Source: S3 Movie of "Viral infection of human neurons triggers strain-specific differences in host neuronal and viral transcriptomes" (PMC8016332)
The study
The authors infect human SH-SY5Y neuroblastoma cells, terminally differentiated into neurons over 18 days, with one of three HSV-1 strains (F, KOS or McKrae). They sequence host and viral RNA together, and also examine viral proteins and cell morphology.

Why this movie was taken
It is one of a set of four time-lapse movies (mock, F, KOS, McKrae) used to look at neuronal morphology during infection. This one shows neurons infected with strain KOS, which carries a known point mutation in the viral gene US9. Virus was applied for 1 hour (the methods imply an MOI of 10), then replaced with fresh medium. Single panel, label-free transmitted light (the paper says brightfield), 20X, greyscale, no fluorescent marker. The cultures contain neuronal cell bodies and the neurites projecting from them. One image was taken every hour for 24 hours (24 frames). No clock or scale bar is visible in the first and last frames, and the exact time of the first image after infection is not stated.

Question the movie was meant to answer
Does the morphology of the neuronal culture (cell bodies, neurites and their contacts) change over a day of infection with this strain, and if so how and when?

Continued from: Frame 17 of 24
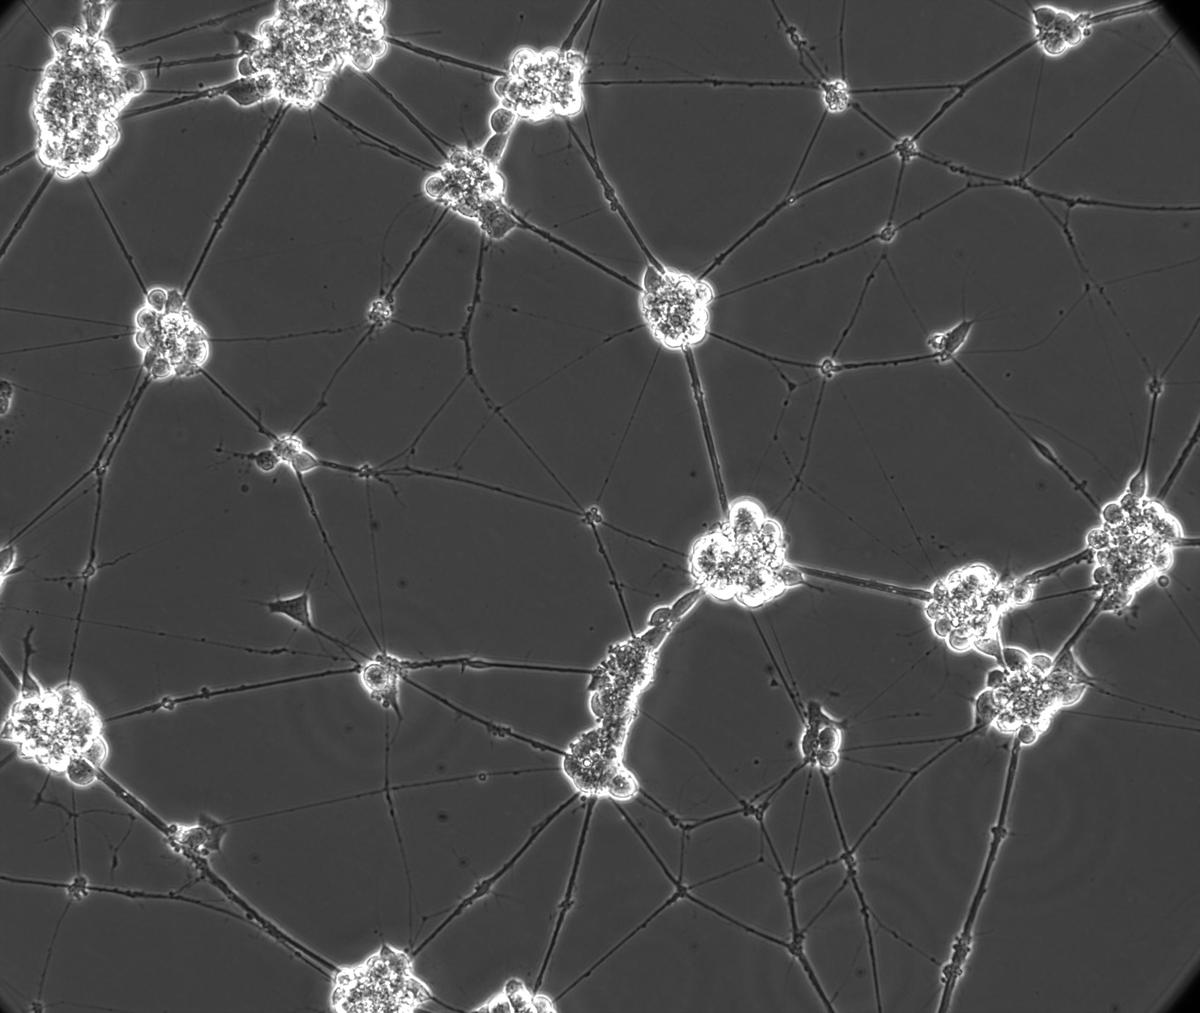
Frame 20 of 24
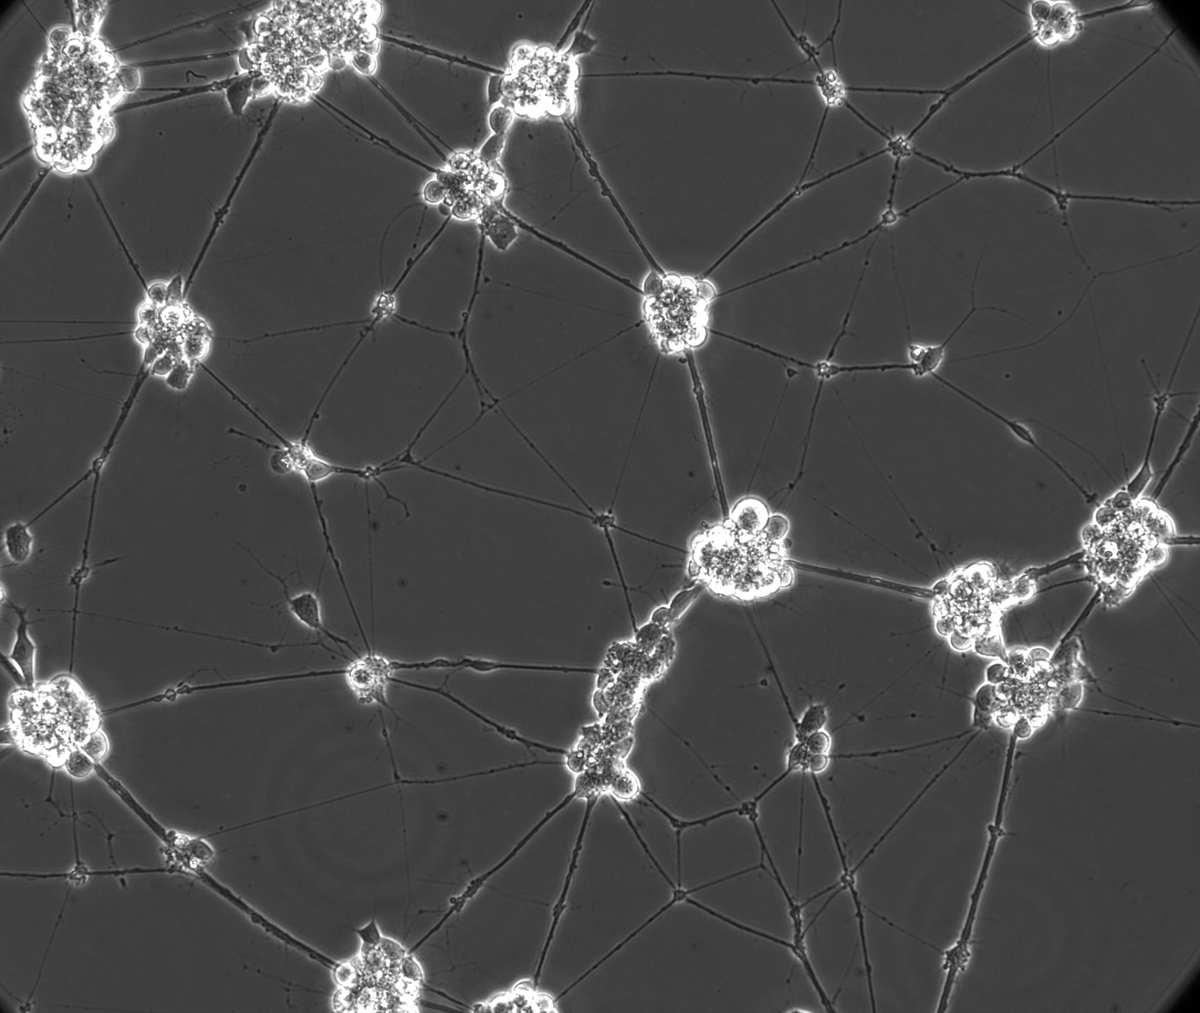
The neurons still move and adhere, but in several isolated cells the balance is tipping back toward rounding. The re-spread soma left of the cord shrinks from a triangle to a teardrop within an hour. The flattened soma at the top of the group below the central clump loses its side lamella in the first hour and shortens by the third, and the flattened cell on the lower-left bundle rounds up by the second. Actomyosin tension is probably winning again over weak adhesions. Fans still spread beside the clump below the right-hand cluster, so the response remains cell-specific.

The spindle swelling on that cluster's cable moves back toward its node in the first hour, pauses, then advances again in the third, so its earlier travel was not one-way. A soma sliding on neurites, moving cytoplasm or shifting tension could do this.

Along the cord, individual somata bulge more clearly, and the central clump carries large smooth domes, suggesting looser contacts or swelling. A beaded neurite above the right-hand cluster breaks in the first hour, while the main cables hold.

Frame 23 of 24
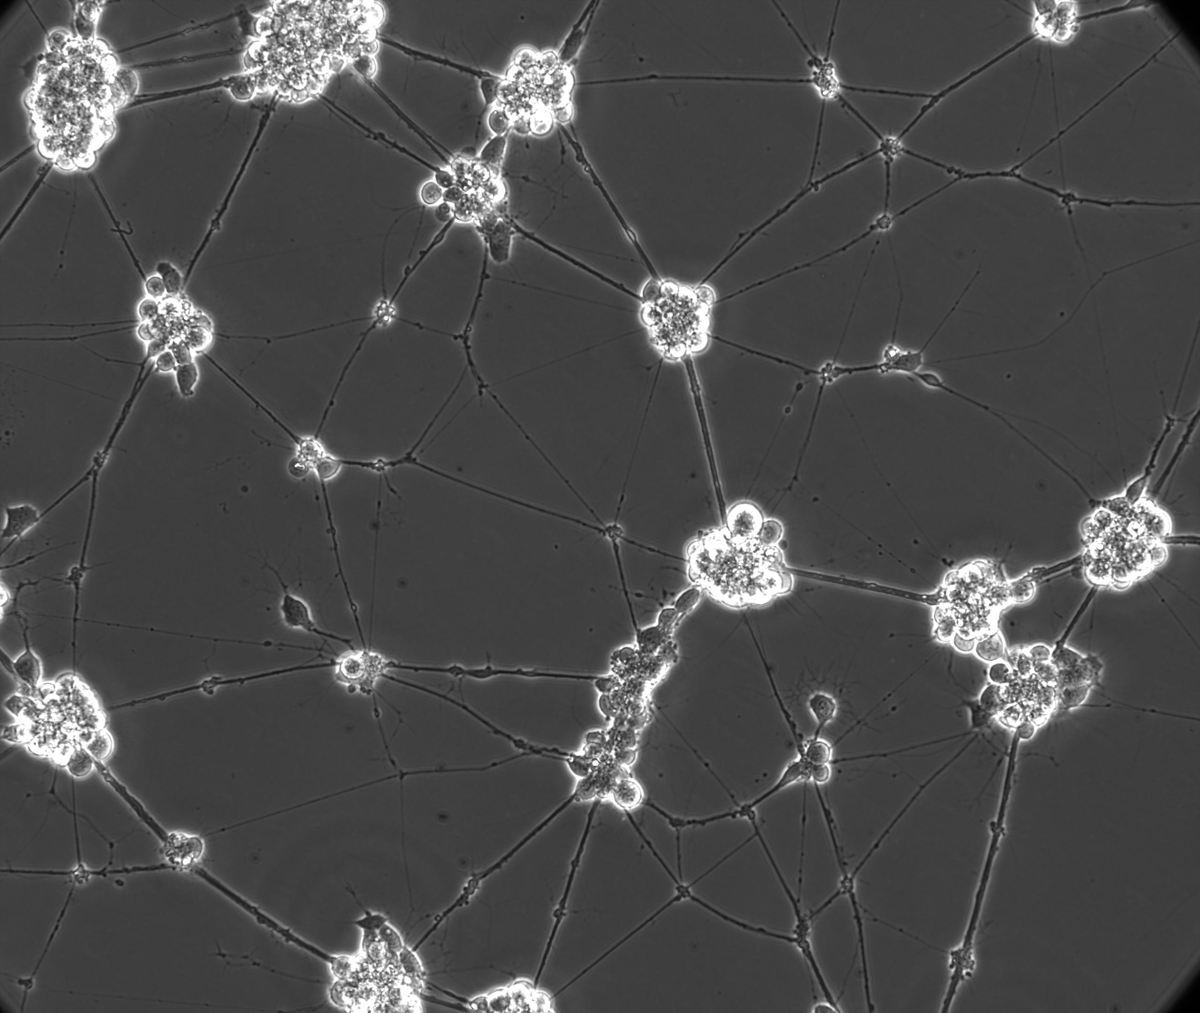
The neurons are still motile and still separating from one another, while the main neurite cables hold. In the small group below the central clump, one soma extends upward in the first hour, then by the second draws into a ball on a thin stalk. By the third hour a spray of fine filaments surrounds it, reaching ground the flattened cell had just vacated, so retraction fibres are likely, though filopodia remain possible. Its neighbour tapers along the adjoining neurite. Cell-cell adhesion is therefore probably weakening even where cells can still reshape their actin.

The spindle swelling slides back toward its node over all three hours, almost reaching it, as that node's soma lengthens. It covers from under one to about two and a half rounded-soma diameters per hour. A soma sliding on neurites fits such slow net movement, but hourly images could miss quicker reversals and the swelling is small, so moving cytoplasm is not excluded.

Fans persist beside the clump below the right-hand cluster, and an oval soma at the left edge becomes angular by the third hour. In contrast, the node left of the cord loses a side process, and the lower-left bundle's soma pushes out a brief wedge in the second hour, then rounds again. Late infection thus shows reorganisation without obvious mass lysis. Mock neurons keep spread clumps and a dense mesh at this stage, so the compaction is linked to infection, although its mechanism is not shown.

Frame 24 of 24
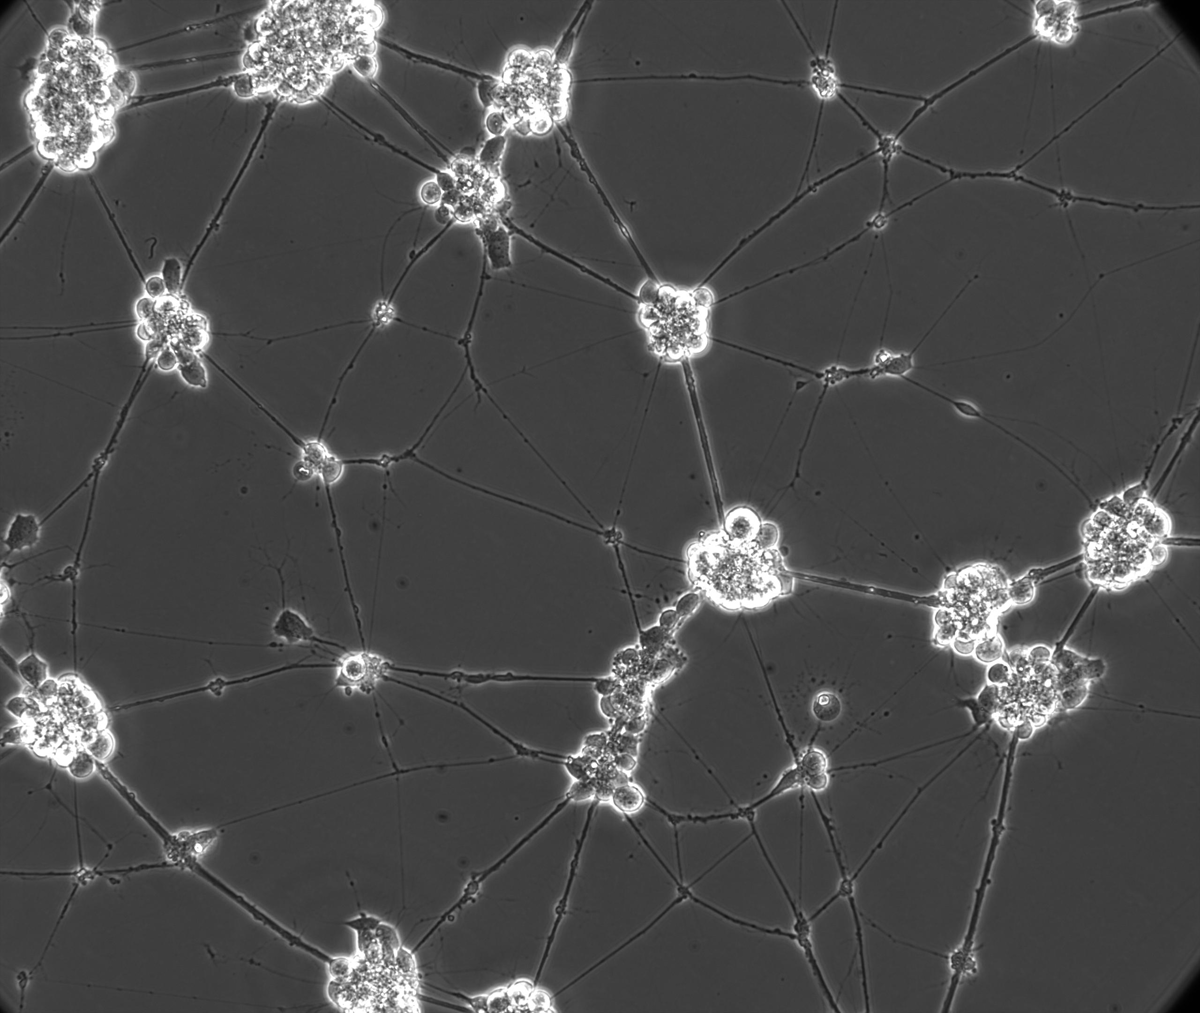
One neuron now appears to be failing, while others keep remodelling. The stalked soma in the small group below the central clump becomes a smooth, swollen sphere within this hour. It loses its bright rim and gains a refractile inclusion, its stalk thins, and its radiating filaments fade into broken remnants. Water entry after loss of membrane control, with collapse of cortical actin, would explain this and suggests necrotic-type death. A ballooned but living cell is possible, and viral causation of this single event is unproven.

Nearby cells still work: the partner soma keeps its tapered process. The spindle swelling reverses again, moving about two rounded-soma diameters toward the right-hand cluster, which fits either a sliding soma or shifting cytoplasm. The soma on the lower-left bundle spreads into a wedge again, whereas the spindle-shaped soma left of the cord shortens and broadens, with thin branched processes beyond it.

The main cables still hold, so the day ends with compacted, loosened clumps on a persisting neurite network, with obvious lysis at most isolated.

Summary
The neurons form a mechanical network: somata cling to one another and to the substrate, while neurites transmit actomyosin tension between clumps. When substrate adhesion weakens relative to tension, cells gather into balls and cables straighten. The first image (0 h of imaging) shows flattened clumps, a continuous central cord and a fine branching mesh. Contraction is clear by 3 h, when about a third of the visible neurite length has gone, and by 5 h, with about half gone, the cords are breaking into compact, bright knots. From 6 to 7 h individual somata bulge from the clumps, probably as cell-cell contacts loosen. Some neurons lengthen or re-spread, once by 3 h and more often between 8 and 16 h, so rounding is partly reversible. By 19 h several have rounded again, although fans persist at clump edges. At 23 h one soma has become a smooth, swollen sphere, possibly dying. Some thin neurites bead, break or zip into bundles, but the main cables persist throughout. Mock neurons do not collapse this way, so the change is linked to infection; viral remodelling of actin and adhesions is a plausible mechanism, not one shown here.

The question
Yes, morphology changes. The largest change comes early: frames 1 to 6 show somata rounding, cords fragmenting and the fine mesh thinning. Bulging of individual somata follows (frame 7 onward) and is marked by frames 20 to 24. Long-range contacts survive as fewer, straighter cables, without obvious mass lysis. Visible neurite length ends about 60% lower, partly because neurites bundle. In the mock movie it dips by about a seventh in the first hours, then recovers, and clumps stay spread. The F and McKrae cultures also round up and lose roughly two thirds and half of their neurite length, F brightening into tight balls several hours later than KOS. The collapse therefore goes with HSV-1 infection and is not peculiar to KOS or, if the other strains lack it, to its US9 mutation. With one field per condition, differences between strains cannot be assigned. No marker identifies infected cells, and the time after infection is uncertain. Re-spreading (frames 4, 9 to 17) argues against a simple one-way cytopathic effect.

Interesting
First, a spindle-shaped swelling shuttles along the cable toward the right-hand cluster (frames 15 to 24), reversing repeatedly with net steps of up to about two and a half rounded-soma diameters per hour. It is narrower than a rounded soma, so it may be a small soma sliding on neurites or moving cytoplasm (low to moderate confidence for a soma). Spindle-shaped bodies also appear on cables late in the McKrae movie, and spread somata migrate in mock. A nuclear dye and faster imaging would separate these, and myosin or dynein inhibitors would test the motor.

Second, flattened cells emerge at clump edges while their neighbours round (frames 14 to 24), and fans appear in McKrae too. They could be uninfected, at another stage of infection, or the substrate-adherent cell type known in SH-SY5Y lines (low confidence). Imaging a fluorescent KOS reporter, then staining for ICP4, MAP2 and vimentin, would distinguish these.

Third, parallel neurites zip into fewer cables and junctions shift as the mesh coarsens (frames 8 to 17). Tension plus shaft-shaft adhesion could save thick bundles while isolated fine branches fail (moderate confidence for zippering, low for protection). The mock mesh does not coarsen comparably, so the net loss needs infection here. Blebbistatin, laser cutting and NCAM blockade would test the mechanism.

